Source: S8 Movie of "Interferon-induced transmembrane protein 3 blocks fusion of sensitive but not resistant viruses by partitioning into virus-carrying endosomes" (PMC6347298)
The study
The authors tag the interferon-induced antiviral membrane protein IFITM3 with fluorescent proteins and follow single virus particles in living human lung epithelial A549 cells, to ask how IFITM3 affects virus fusion with endosomes.

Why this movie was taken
A549 cells stably expressing IFITM3-imTFP1 (blue) were treated with 1 μM Amphotericin B, a drug known from earlier work to counter IFITM3's antiviral activity. The particles are HIV-1 cores carrying influenza HA and NA (IAVpp), labelled with free mCherry (red), which can escape through a fusion pore, and YFP-Vpr (green), which stays with the viral core; both together look yellow. Particles were bound in the cold and entry was started by adding warm buffer. Widefield microscopy, Z-stacks nominally every 6–8 s; whether frames are projections or single planes is not stated for this movie. The printed clock runs from about 0 to 73.5 min; parts are slowed to 0.2x, so use the clock. White arrows are the authors'. Scale bar 2.1 µm.

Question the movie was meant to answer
How does a virus particle behave relative to IFITM3 signal in drug-treated cells, and does it release its mCherry; if so, when and where?

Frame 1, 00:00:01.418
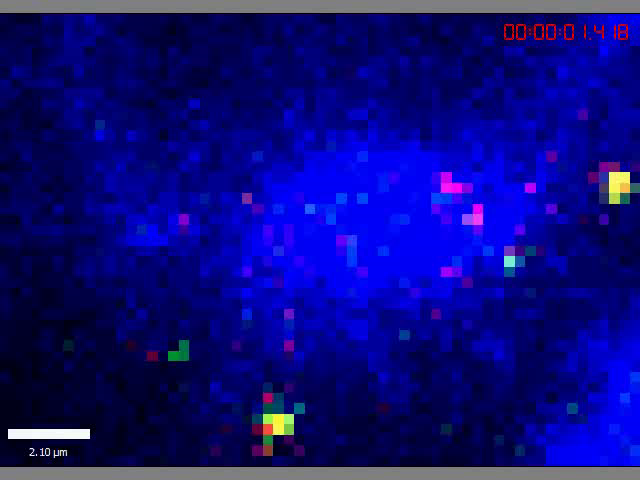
Influenza HA drives entry here. HA and NA coat an HIV-1 core, and HA binds sialic acid on the A549 cell. The cell normally internalises such particles into endosomes, where falling pH refolds HA and fuses the viral and endosomal membranes. IFITM3, a membrane protein concentrated in late endosomes and lysosomes, blocks this step; earlier work suggests that it lets lipids mix but prevents a pore from opening. Amphotericin B, a sterol-binding polyene, counters that block, probably by altering membrane properties. A pore would let free mCherry dilute into the cytosol while YFP-Vpr stays with the core, so the test is whether a particle loses mCherry alone, and whether IFITM3 is around it when it does.

At about 1 s, entry has barely begun. Two particles carry both labels and so still hold their mCherry; both lie outside the densest IFITM3 signal, and having been bound in the cold, they are probably still at the cell surface. IFITM3 forms a broad mass several micrometres across, probably crowded endosomes too close together to resolve. A few weak spots show mainly Vpr or mainly mCherry; this early, they more likely reflect incomplete labelling, autofluorescence or noise than fusion.

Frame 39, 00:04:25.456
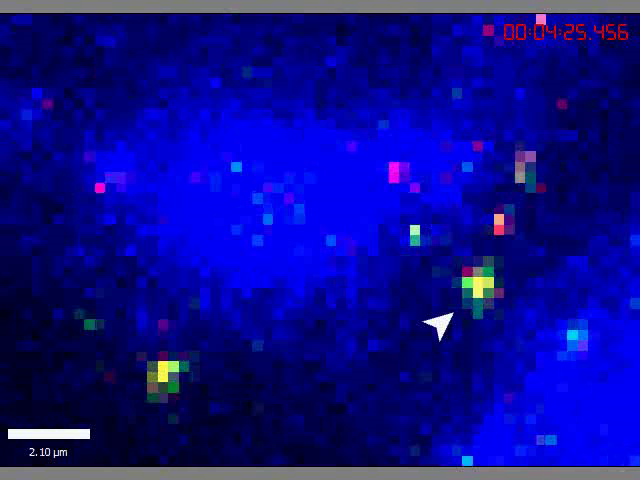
No particle has given a fusion signature in these first four and a half minutes, as expected if uptake and endosomal acidification have hardly started. The arrowed virus came into view between 0:49 and 1:07, probably from another focal plane, and it still carries mCherry together with YFP-Vpr. It sits in the IFITM3-poor gap between two dense IFITM3 regions. Its shift largely matches that of the lower particle and the IFITM3 mass, so much of it is stage drift or whole-cell movement. With no clear long-range transport of its own, it is probably still on the surface or in a peripheral early compartment.

The bright particle first seen near the right edge dims between about 1:19 and 1:37, and a faint double-labelled spot lingers near the same place. Losing both labels together argues against a pore, which should spare Vpr; it more likely shifted in focus.

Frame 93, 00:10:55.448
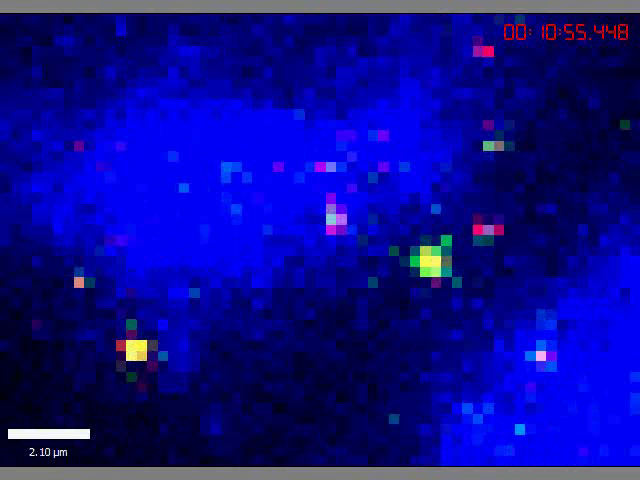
Neither bright virus has released its core contents by about 11 min. Both the arrowed particle and the lower one still carry mCherry with YFP-Vpr, and small swings between Vpr-rich and mCherry-rich appearance come and go without a lasting loss of mCherry. HA has therefore probably not yet met the low pH it needs, which fits influenza entry in other cells, where fusion usually waits for endosomes to mature.

The arrowed virus stays just outside the dense IFITM3 region. Much of its movement is again shared with the lower particle and the IFITM3 mass; what remains, roughly half a micrometre in 6.5 min, is far too slow for sustained motor-driven transport. Confined motion like this suits a virus at the surface or in a peripheral endosome, and the frames cannot separate the two.

A dimmer spot carrying both labels seems to have moved from the gap to the border of the IFITM3 mass, but its ratio fluctuates too much to read fusion.

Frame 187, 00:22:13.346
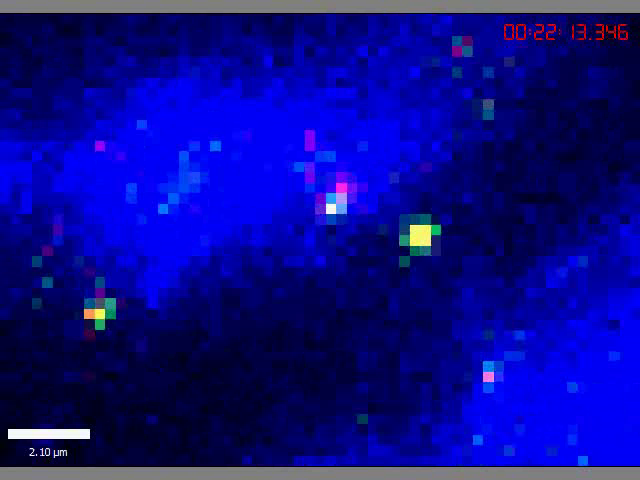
Neither bright virus has opened a pore by about 22 min. The arrowed particle still carries mCherry with YFP-Vpr, so its HA has either not yet met low enough pH or has been triggered without forming a pore that lets mCherry out; content labels cannot tell these apart. It stays in the IFITM3-poor gap, with only small, confined movement.

IFITM3 membranes are rearranging around the lower virus. Between about 16 and 19 min the dense IFITM3 region extends a lobe up to this particle, probably endosomes moving outward, but by 22 min the two are over a micrometre apart. They came close without evidence of stable merging. The particle looks smaller and weaker in both labels, yet keeps both, which suggests a focus change more than content release.

Mainly mCherry spots brighten briefly at the IFITM3 border around 20 min. Released mCherry should disperse in the cytosol, so these are more likely autofluorescent or mCherry-containing vesicles than a fusion event.

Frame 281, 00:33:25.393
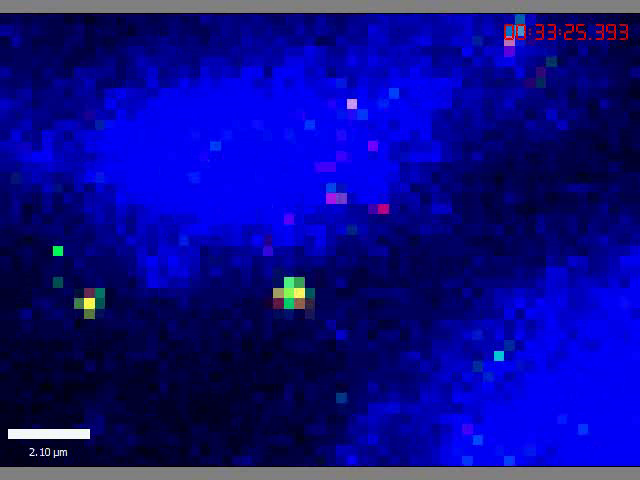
The arrowed virus has probably met acid, so it is likely inside an endosome by about 26 min. From about 25 min its YFP-Vpr fades, reaching roughly a tenth of its 22-min level at 28:55, while its mCherry barely changes; by 29:13 YFP is back in full. The steady mCherry argues against a focus change, and the lower virus keeps its YFP, which argues against bleaching. YFP is quenched by acid, so protons probably leaked into the particle and were then cleared. Influenza pseudoviruses usually keep their interior neutral before fusion (PMC10406333), so this is unusual; leaky HA activity or the pore-forming drug could explain it. Because mCherry stayed, no pore wide enough to release it opened.

The virus then switches to long-range transport. It shifts almost 1 µm at 31:37, reverses, and by 33:25 lies about 4.5 µm away, with brief back-steps, while the lower virus and the IFITM3 mass barely move. Microtubule motors such as dynein and kinesin would fit, although neither is labelled. At 33:25 it still holds both labels and lies just outside the dense IFITM3 region.

The large mCherry-only body at the field edge around 24–26 min is too big for a single virus and is probably an autofluorescent compartment.

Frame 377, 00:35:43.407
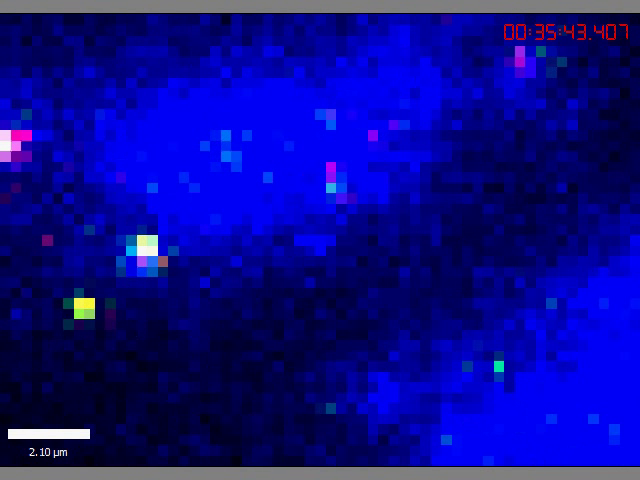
The arrowed virus has probably entered an IFITM3-positive endosome. After 33:25 it continued its run in the same direction, covering about 2.9 µm by 33:37 (roughly 0.25 µm/s), to a small IFITM3 lobe already waiting at the border of the dense mass. IFITM3 signal joins its mCherry and YFP-Vpr at 33:37 and is stronger by 33:43. The three signals then stay together for two minutes as the virus moves, so chance overlap is unlikely; its own endosome probably fused with an IFITM3-bearing one, although that merging is not resolved. The lower virus remains free of IFITM3, which argues against a general imaging artefact.

The virus still carries mCherry, so IFITM3 has arrived before any release. Whether Amphotericin B lets a pore open in this membrane remains to be seen.

The two viruses touch around 34:31 and separate by 34:55, so their carriers met without lasting fusion. The large mCherry-rich body entering at the field edge also shows signal in the other channels, consistent with broad autofluorescence, perhaps from a lysosome.

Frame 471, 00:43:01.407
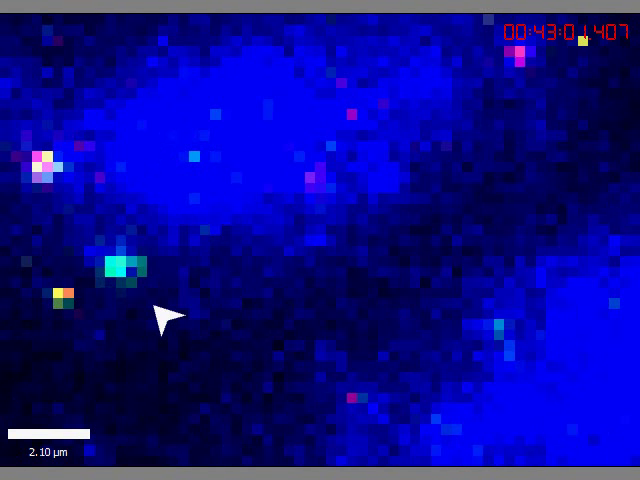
The arrowed virus has very probably fused from within an IFITM3-positive endosome. Until 42:13 its mCherry and YFP-Vpr stay together with IFITM3. Six seconds later, at 42:19, the mCherry has fallen to background, and it is still missing at 43:01, while Vpr and IFITM3 hardly change at the moment of loss. Such a sudden, one-label loss is the signature expected when a pore lets mCherry (about 27 kDa) dilute into the cytosol.

The other explanations fit poorly. The lower, IFITM3-free virus keeps its mCherry, which argues against bleaching, and loss of focus would dim Vpr too. Acid should quench YFP before the more acid-resistant mCherry, and mCherry spilled into the endosome lumen should stay nearby.

Release comes more than 8 min after IFITM3 joined the virus, strengthening the case for a shared compartment. Amphotericin B therefore seems to permit fusion without removing IFITM3, although one particle cannot prove that the drug caused it. The core has not visibly left the endosome.

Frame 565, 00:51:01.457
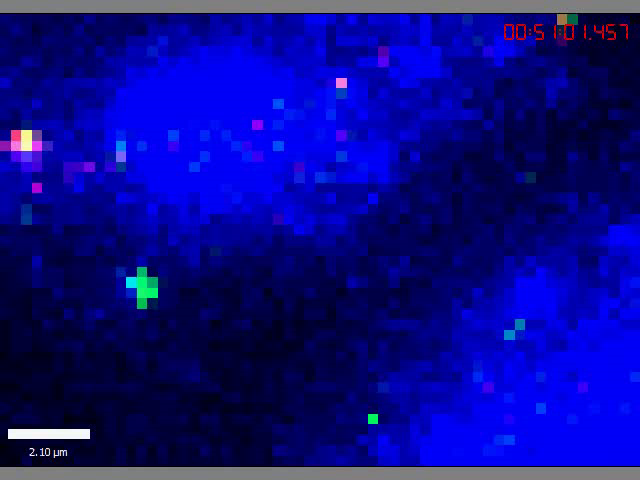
The arrowed virus has kept its fused state: over eight minutes mCherry does not return to its YFP-Vpr core, apart from the other virus passing beside it. Vpr signal begins to fall in the last minutes.

The second virus has probably released its content too. By 43:31 it is poor in Vpr but rich in mCherry. It then darts about 3 µm past the arrowed core by 43:43 and comes back to touch it by 44:19, a fast reversal that suits motor-driven transport. From 45:43 to 46:55 a spot beside the core holds mCherry with almost no Vpr signal. At 47:07 mCherry is gone and a separate Vpr spot lies about 0.6 µm from where it was. YFP quenched by acid and then restored as a pore opens would give this sequence, as known from Lassa pseudoviruses (PMC10406333). Contact with the core leaves the identity uncertain, and this spot has at most weak IFITM3 of its own, so where it fused is unclear.

Only one Vpr spot is visible afterwards, so the cores may overlap or one may have left focus. IFITM3 lies up to about 0.6 µm to the side of the core around 49 min, so core and IFITM3 membrane may be loosening, or they moved between exposures.

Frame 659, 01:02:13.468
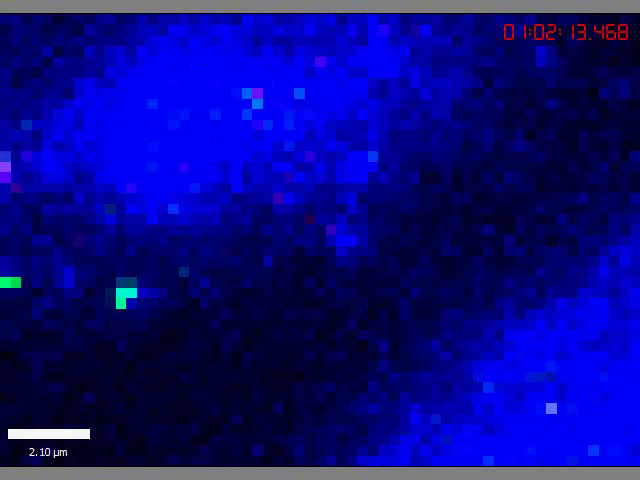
The virus content stays released: the YFP-Vpr core shows no lasting mCherry over another eleven minutes, so the pore signature has now lasted about 20 min since 42:19. The core wanders back and forth within about 2 µm, without a sustained run, beside the dense IFITM3 mass, which itself shifts outward by about 1 µm.

The core is also losing Vpr. By about 60 min its YFP spot has shrunk to less than half its size just after fusion, although YFP held up for over 40 min before it. In other cells, including A549, labelled Vpr leaves cores within minutes of fusion, with a half-time near 11 min, and moves to the nucleus (PMC4625717). Shedding here would fit a core open to the cytosol, although bleaching or focus could add to the dimming.

IFITM3 signal on the core is uneven, clearest around 56:43, 60:19 and 62:13, so the core is probably on or close to IFITM3-bearing membrane; so small a spot cannot show whether it is docked or free nearby.

A second Vpr spot lacking mCherry appears at the field edge at 56:43 and again at 62:13. It could be the other fused core, but the gaps prevent tracing it.

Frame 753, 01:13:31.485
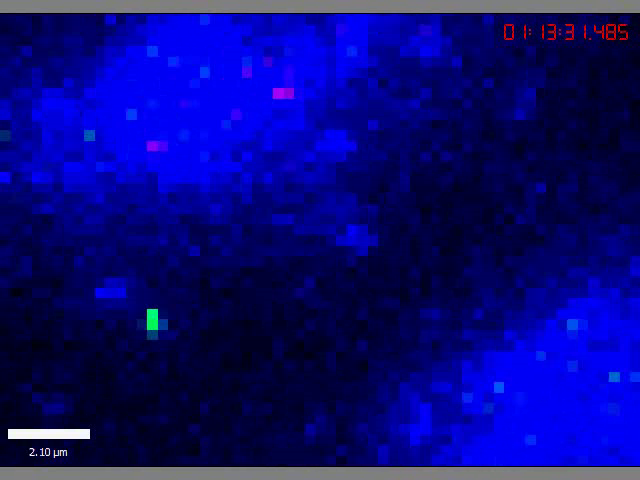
The fused virus keeps its post-fusion state to the end: mCherry does not return to its YFP-Vpr core in these last eleven minutes, about 31 min after the loss at 42:19. Vpr itself keeps declining, to roughly a quarter of its level just after fusion, as expected if the core goes on shedding it, though bleaching and focus are not excluded. The core remains mobile, moving about 2 µm outward by 1:05:49, returning by 1:07:49, then shifting again without a sustained run.

A small IFITM3-bearing compartment shadows it. The two overlap around 1:07:49 and 1:11:37, often lie about half a micrometre apart, and separate to roughly 1.3 µm at 1:05:49 and 1:13:31. The core may therefore be loosely associated with this compartment or free in the nearby cytosol, although motion between channel exposures could add to the gap.

The mCherry-rich body reappears at the field edge without meeting the core. Overall, IFITM3 joined this virus more than 8 min before its mCherry escaped, which fits fusion inside an IFITM3-positive endosome under Amphotericin B; showing that the drug permitted it needs untreated controls.

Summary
Influenza HA carries an HIV-1 core into the cell and, at low endosomal pH, drives membrane fusion. IFITM3 on late endosomes and lysosomes normally blocks pore opening, and Amphotericin B counters the block. A pore lets mCherry escape while YFP-Vpr marks the core. For about 30 min the arrowed virus kept its mCherry and moved only locally in an IFITM3-poor area. Between about 25 and 28:55 its YFP faded almost completely while mCherry held, then returned by 29:13, so its interior was probably acidified for a time inside an endosome. It then made fast runs with reversals, probably pulled by microtubule motors, and met a small IFITM3 lobe at 33:37. All three signals stayed together afterward, so its endosome had probably acquired IFITM3. Between 42:13 and 42:19 mCherry vanished while Vpr and IFITM3 remained. The mCherry never returned up to 73:31, and the core gradually lost Vpr while moving around beside IFITM3 membranes. A second virus lost its YFP by 43:31–45:43, reached the same area, and probably released its content between 46:55 and 47:07, although its identity is uncertain.

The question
The arrowed virus stayed outside dense IFITM3, joined an IFITM3-positive compartment at 33:37–33:43 and lost mCherry there between 42:13 and 42:19, more than 8 min later. The views at 35:43 (three signals together), 42:13 and 42:19 (before and after loss) and 43:01 to 73:31 (no recovery) show it. The movie answers clearly that mCherry was released and when. It answers "where" only partly: release coincided with IFITM3 signal, but widefield resolution cannot prove that both shared one membrane. The second virus's release is only probable. In the study's S5 movie, with no drug mentioned, a virus travels with IFITM3 endosomes without fusing, but single particles cannot show that the drug permitted fusion. Other work also finds that Amphotericin B promotes influenza entry largely independently of IFITM3 (PMC13100133).

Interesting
1. The arrowed virus lost and regained YFP, without losing mCherry, about 13 min before it fused. Influenza pseudoviruses usually fuse without such acidification (PMC10406333), so the drug may have let protons through the viral membrane, or HA may have leaked. I am fairly sure of the signal change, not of its cause. A pH-insensitive core label, with and without the drug and HA inhibitors, would test it.

2. More than 8 min separated IFITM3 arrival from release. The compartment may still have been acidifying, or IFITM3 may have slowed pore opening despite the drug. The interval is secure, its meaning is not. A pH-sensing virus and a lipid-mixing dye, compared in many particles with and without IFITM3 and the drug, would separate these.

3. After release, the core dimmed in Vpr to about a quarter, and it repeatedly overlapped and parted from a small IFITM3 compartment (together at 1:07:49 and 1:11:37, about 1.3 µm apart at 1:05:49 and 1:13:31). Vpr shedding after fusion is known (PMC4625717), but whether this core is tethered or free is uncertain, since sequential channel exposure can mimic gaps. Simultaneous, fast 3D imaging or correlative electron microscopy would test it.

